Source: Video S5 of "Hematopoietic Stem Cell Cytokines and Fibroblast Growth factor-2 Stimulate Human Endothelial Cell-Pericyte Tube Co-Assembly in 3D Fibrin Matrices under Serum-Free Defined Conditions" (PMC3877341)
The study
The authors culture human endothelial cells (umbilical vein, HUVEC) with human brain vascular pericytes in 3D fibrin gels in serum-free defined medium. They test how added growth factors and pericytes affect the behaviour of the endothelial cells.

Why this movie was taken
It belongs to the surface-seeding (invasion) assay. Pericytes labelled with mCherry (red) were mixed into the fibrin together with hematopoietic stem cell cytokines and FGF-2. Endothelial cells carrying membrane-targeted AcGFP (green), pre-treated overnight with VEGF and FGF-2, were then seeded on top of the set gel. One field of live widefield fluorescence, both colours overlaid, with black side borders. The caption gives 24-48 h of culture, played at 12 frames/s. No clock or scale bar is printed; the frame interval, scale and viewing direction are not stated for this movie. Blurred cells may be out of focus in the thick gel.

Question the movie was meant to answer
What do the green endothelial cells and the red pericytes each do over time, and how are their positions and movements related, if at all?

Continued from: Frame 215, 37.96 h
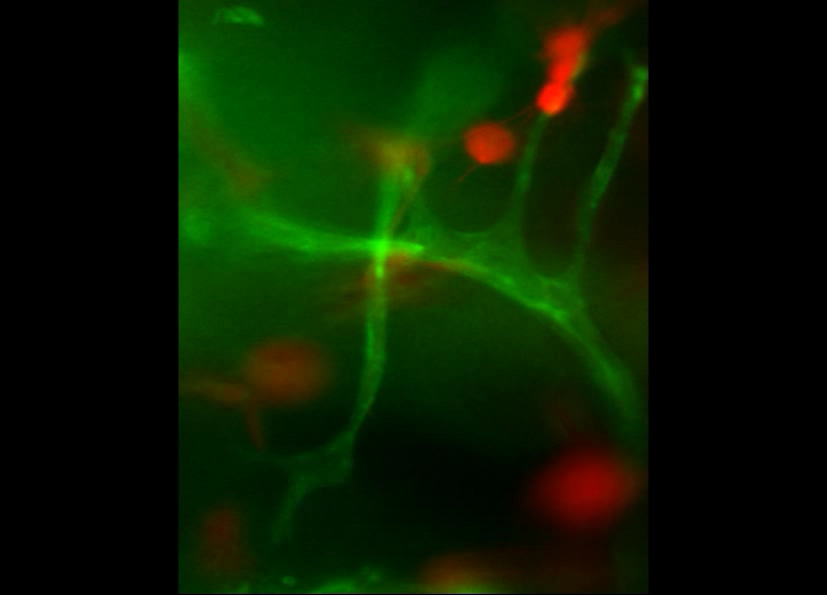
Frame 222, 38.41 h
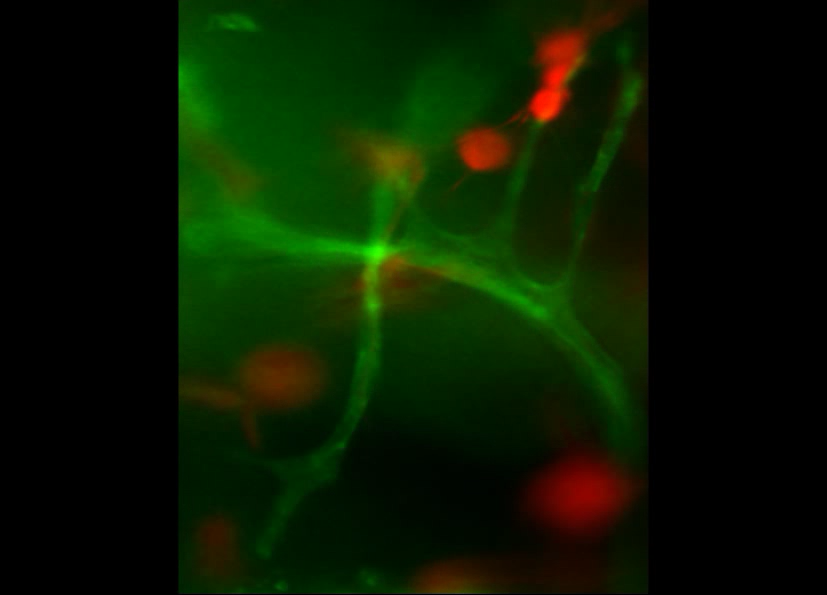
The second sprout is moving forward as separate cell segments, not extending as one fixed cord. The bright membrane wedge past the crossing shortens from about 38.1 h and is largely drawn into the crossing by 38.3 h, while the signal ahead of it becomes more diffuse. This supports my guess of a leading cell's rear retracting, probably by actomyosin contraction. Behind it, fine membrane strands now run up to the crossing over the mCherry strand, perhaps a following cell extending into the vacated space. Continued transit argues further against a fixed fusion.

The oblique branch pushes a small, dim tip ahead of its brighter shaft while its base thins, suggesting cytoplasm is shifting outward. The first sprout's downward arm advances and its bend smooths.

The flank finger still meets the chain pericyte, whose short processes toward its rounded neighbour become more distinct. At the crossing, the compact pericyte mass keeps its place while its arm along the second trunk lengthens. Endothelial segments and a pericyte process are thus using the same track, in opposite directions.

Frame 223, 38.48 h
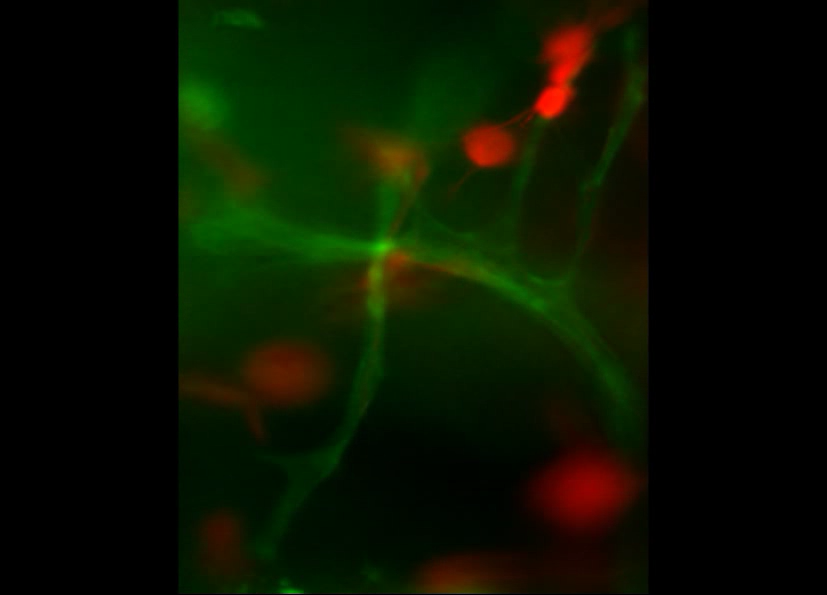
The endothelial network and its pericytes essentially hold their arrangement over this one imaging step, about 11 minutes. AcGFP-membrane signal falls by about a quarter across both sprouts and the background together while mCherry does not, so an illumination or exposure change is likelier than membrane loss, and the fainter tips should not be read as retraction. After subtracting the shared drift, the first sprout's downward tip gains nothing clear, and the flank finger still ends at the lowest chain pericyte. The crossing remains the brightest membrane point, so the transit of cell segments that I proposed neither advances nor reverses visibly.

The pericytes also stay put. A fine mCherry process now looks almost continuous between the rounded and lowest chain cells, suggesting that they touch through thin arms, though better focus may simply reveal an existing link. The mCherry strands beside both endothelial trunks stand out more because AcGFP is dimmer, but they are not new: the spindly cell's process has followed the first stalk and the crossing mass's arm the second trunk. Pericyte processes lying along endothelium is therefore the likelier reading.

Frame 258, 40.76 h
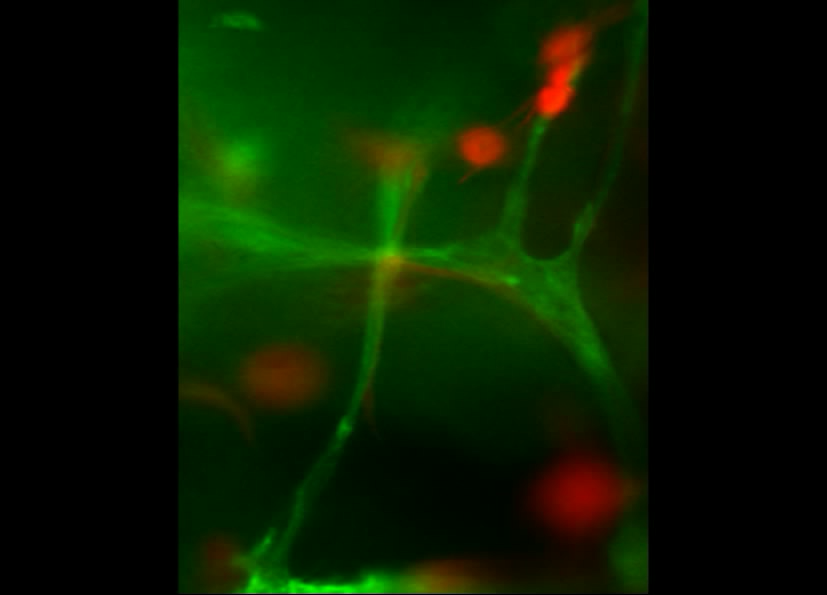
The first endothelial sprout now appears to join another endothelial structure. It absorbs its side arm by about 38.9 h and advances as a single straight shaft, while membrane-bright endothelium spreads in from the field's edge. By 40.4 h the two look continuous, so anastomosis is plausible, though depth and a shared lumen are unresolved. A membrane-bright bead creeps toward the tip from about 39.6 h, possibly marking the rear of one cell or the front of its follower.

The second trunk widens where the flank finger and oblique branch meet, and their angle rounds into a smooth arc, as cell spreading under tension would produce. The finger thickens onto the chain pericytes. Beyond the crossing, the leading segment fans out and the crossing dims, while fresh strands arrive behind, supporting cell transit.

Pericyte arms grow along both endothelial tracks from the brightening mass at the crossing. The one on the second trunk reaches the branch hub by about 40.5 h while AcGFP there is nearly steady, so uncovering does not explain its advance. The one on the first shaft lengthens by about 39.6 h. Other pericyte bodies largely stay put, although the rounded one becomes more compact. A blurred endothelial cell moves toward a faint pericyte.

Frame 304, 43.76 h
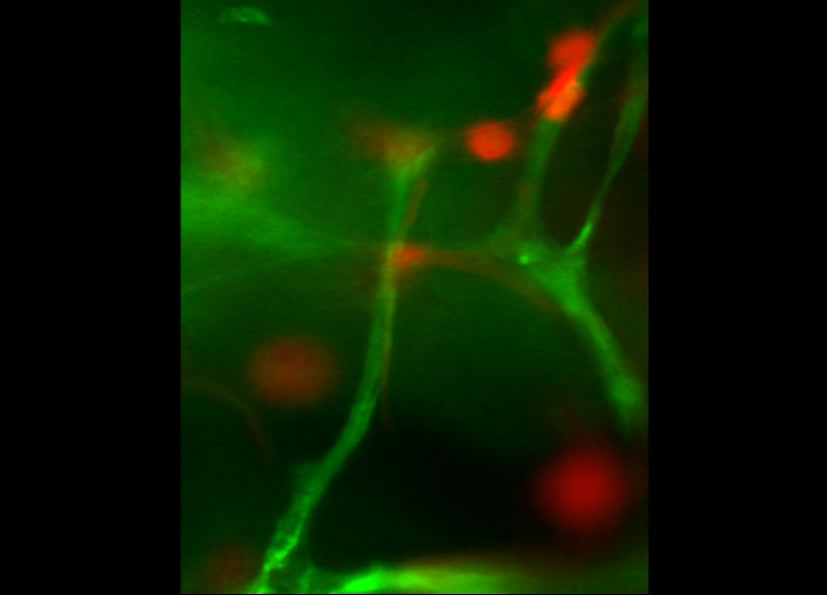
The endothelial cells are now passing along the network, and a pericyte is drawn in behind them. In the second sprout, two bright strands at the crossing fade after 41.3 h and the bridge to the hub dims. Meanwhile the trunk's rear comes in from the field edge, ending bluntly by 43.76 h. This fits actomyosin-driven rear retraction into the hub, which turns the trunk into a migrating segment. A swelling, probably a cell body, moves out along the oblique branch, leaving a thin, membrane-bright base, and their smooth arc sharpens into a V, probably under tension.

In the first sprout, thicker endothelium advances from the field-edge structure along the shaft and replaces the narrow segment, supporting continuity but not a shared lumen. Its side protrusion peaks near 43.2 h, then mostly retracts.

The mCherry mass at the crossing brightens further. From about 43.0 h the spindly pericyte's upper end lets go of its original site and slides down its own process toward that mass, so this cell is translocating along the first sprout, not only reaching along it. From about 42 h another arm grows from the bridge up the flank finger. The rounded pericyte loses its lower process by 41.7 h.

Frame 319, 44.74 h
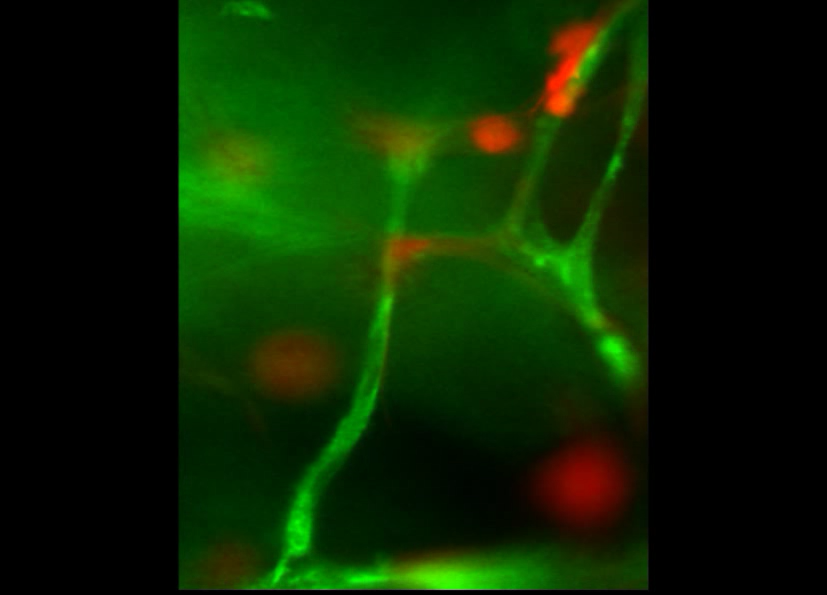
The endothelial cells are now moving as a relay, each leaving its place to a follower. On the oblique branch, the membrane-bright rear at its base tightens by 43.96 h, detaches from the hub by 44.2 h and slides outward as a bead. A pointed protrusion from the hub follows, linking up by 44.4 h and then broadening. Actomyosin-driven rear release, with VE-cadherin keeping follower and leader attached, would explain this. The trunk's rear compacts and pulls toward the hub, mostly after 44.4 h.

The first sprout's lower end also gathers into a blunt rear, tethered by a thin strand to the field-edge endothelium. This weakens my reading of a lasting anastomosis there.

Pericytes travel these routes too. The spindly cell's rear slides nearly all the way to the crossing by 44.7 h, leaving its old site empty and merging with the mass there, so recruitment of a whole pericyte onto the endothelial network is visible. Another mCherry process appears on the second trunk from about 44.5 h, beside the retracting endothelial rear. The chain pericytes remain lobed as membrane-bright endothelium passes alongside, possibly reflecting contact-dependent reshaping, while their bodies stay there.

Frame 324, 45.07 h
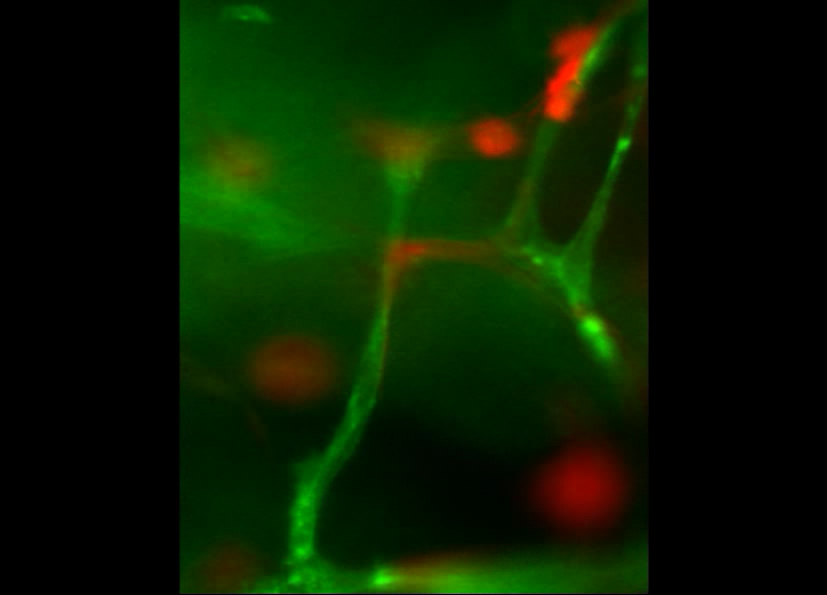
The endothelial relay continues: one cell's rear is hauled toward the hub while the leader on the oblique branch moves away from it. Discounting drift, the trunk's compact rear advances clearly toward the hub, mostly after 44.87 h. The leader's rear draws into a smaller bead and slides outward, its follower still attached by a thinning process. The hub dims and slims between them, suggesting that membrane and cytoplasm are leaving for the branches, although a general AcGFP decline contributes.

The first sprout's thin tether is replaced by a broad, speckled foot merging with the field-edge endothelium, and a small side protrusion appears above it. A following cell has probably spread into the gap, so the link is being renewed rather than lost, as I had suspected. Its upper shaft narrows below the crossing.

On the trunk, a pericyte creeps toward the hub along the retreating endothelial rear, its bright front overlapping it and a fainter tail behind. At the crossing, the pericyte mass spreads along the bridge and down the upper shaft now that the spindly cell's tail has been drawn in. Pericyte bodies in and near the chain hold position.

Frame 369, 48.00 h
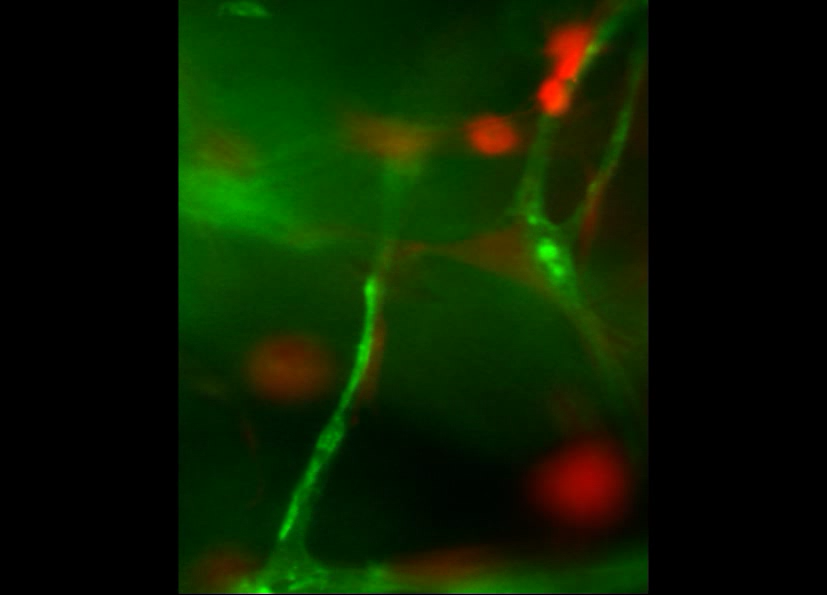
The endothelial cells keep migrating in relay, and pericytes now migrate along their tracks. The trunk's rear reaches the hub by about 46 h, then stalls as membrane-bright patches, probably a contracted cell body. The leader's bead leaves along the oblique branch by 46.57 h.

The trunk pericyte follows: it passes the stalled endothelium, turns onto the oblique branch by 46.4 h, and by 48 h its body lies on that branch with a splayed front and its rear gone from the trunk. The mass at the crossing also divides between two tracks. One part shifts along the bridge and fills a broad triangle against the hub; the other moves down the first shaft, thickening into a body beside it by about 47 h. These are probably the central and spindly pericytes, but which went where is unresolved. PDGF-BB or HB-EGF could drive this, though nothing here reports them.

The first sprout's side protrusion branches by 46 h and is absorbed by about 47.5 h. A narrow, membrane-bright segment then advances toward the crossing past the shaft pericyte, which moves the opposite way, leaving a dim foot at the field-edge endothelium. The pericyte bodies in and near the chain largely stay put, though the lowest rounds up.

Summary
Endothelial cells invade the fibrin first, and several pericytes then join and travel along their tracks. At 24 h pericytes are dispersed and endothelium is sparse in focus. Two sprouts extend (27-32 h), forking and pruning side branches, probably through actin protrusion and actomyosin retraction, with membrane-type metalloproteinases opening the matrix as in related cultures. From about 32 h the spindly pericyte's process follows the first stalk behind its tip. The sprouts cross at about 33.5 h, but the second continues past the first, so this was not a fixed end-to-side fusion. A compact pericyte mass forms at the crossing from about 35.5 h and grows an arm along the second trunk that reaches the hub by about 40.5 h. By 37.4 h an endothelial flank finger appears to meet the chain pericytes. Endothelial rears later move forward and followers fill in, most clearly at 43.8-46.6 h, which indicates migration in relay. Meanwhile the spindly pericyte leaves its site and slides to the crossing (43.0-44.9 h), another moves from the trunk onto the oblique branch (44.5-48 h), and the crossing mass shifts toward the hub and down the first shaft. I saw no convincing lumen.

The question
The movie answers this in part, and clearly for order. Endothelial cells sprout, branch and travel without a pericyte at the tip (24.00, 32.93 and 34.83 h). Pericytes first send processes along the endothelium (32.35-40.76 h), then some move whole bodies along it (43.76-48.00 h). Not all do: the chain, the rounded cells and the large blurred one stay in place, and an edge pericyte moves in and back out with no clear tie to a sprout. The relation is therefore endothelium first, with selected pericytes following its tracks, sometimes moving opposite to the endothelial cells there. Widefield depth leaves contact and wrapping unproven. The movie has no culture without endothelium; in related collagen cultures pericytes did not migrate without it, and PDGF-BB, PDGF-DD, endothelin-1, HB-EGF and TGF-beta1 from endothelium drove recruitment (PMC9441561). Nothing here identifies the signal.

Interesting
First, endothelial cells appear to replace one another along the same path (43.76-48.00 h), perhaps reusing tunnels already cleared in fibrin. Sprouting endothelial cells overtake one another in aortic explants too (PMC6594931). I am fairly confident of the transit, less so of the tunnels. Mosaic nuclear labels with labelled fibrin, and metalloproteinase inhibition after tracks form, would test this.

Second, pericytes move along tracks as endothelium withdraws from them (45.07 and 48.00 h). In related cultures pericytes migrate within endothelial guidance tunnels and help lay basement membrane there (PMC9441561), so they may be using, and perhaps holding open, the same channels. Confidence is high for the movement and low for the function. Confocal imaging with laminin and collagen IV staining, then laser ablation of a track-bound pericyte, would test it.

Third, the flank finger enters the gap between pericytes and later runs along the chain (36.20-48.00 h), so stationary pericytes may guide endothelial tips by adhesion or secreted cues. In the companion sprouting movie, endothelial tips also reach a pericyte cluster that stays largely in place. Confidence is low, because chance is possible. Tip headings could be compared with randomised pericyte positions, and N-cadherin could be blocked.

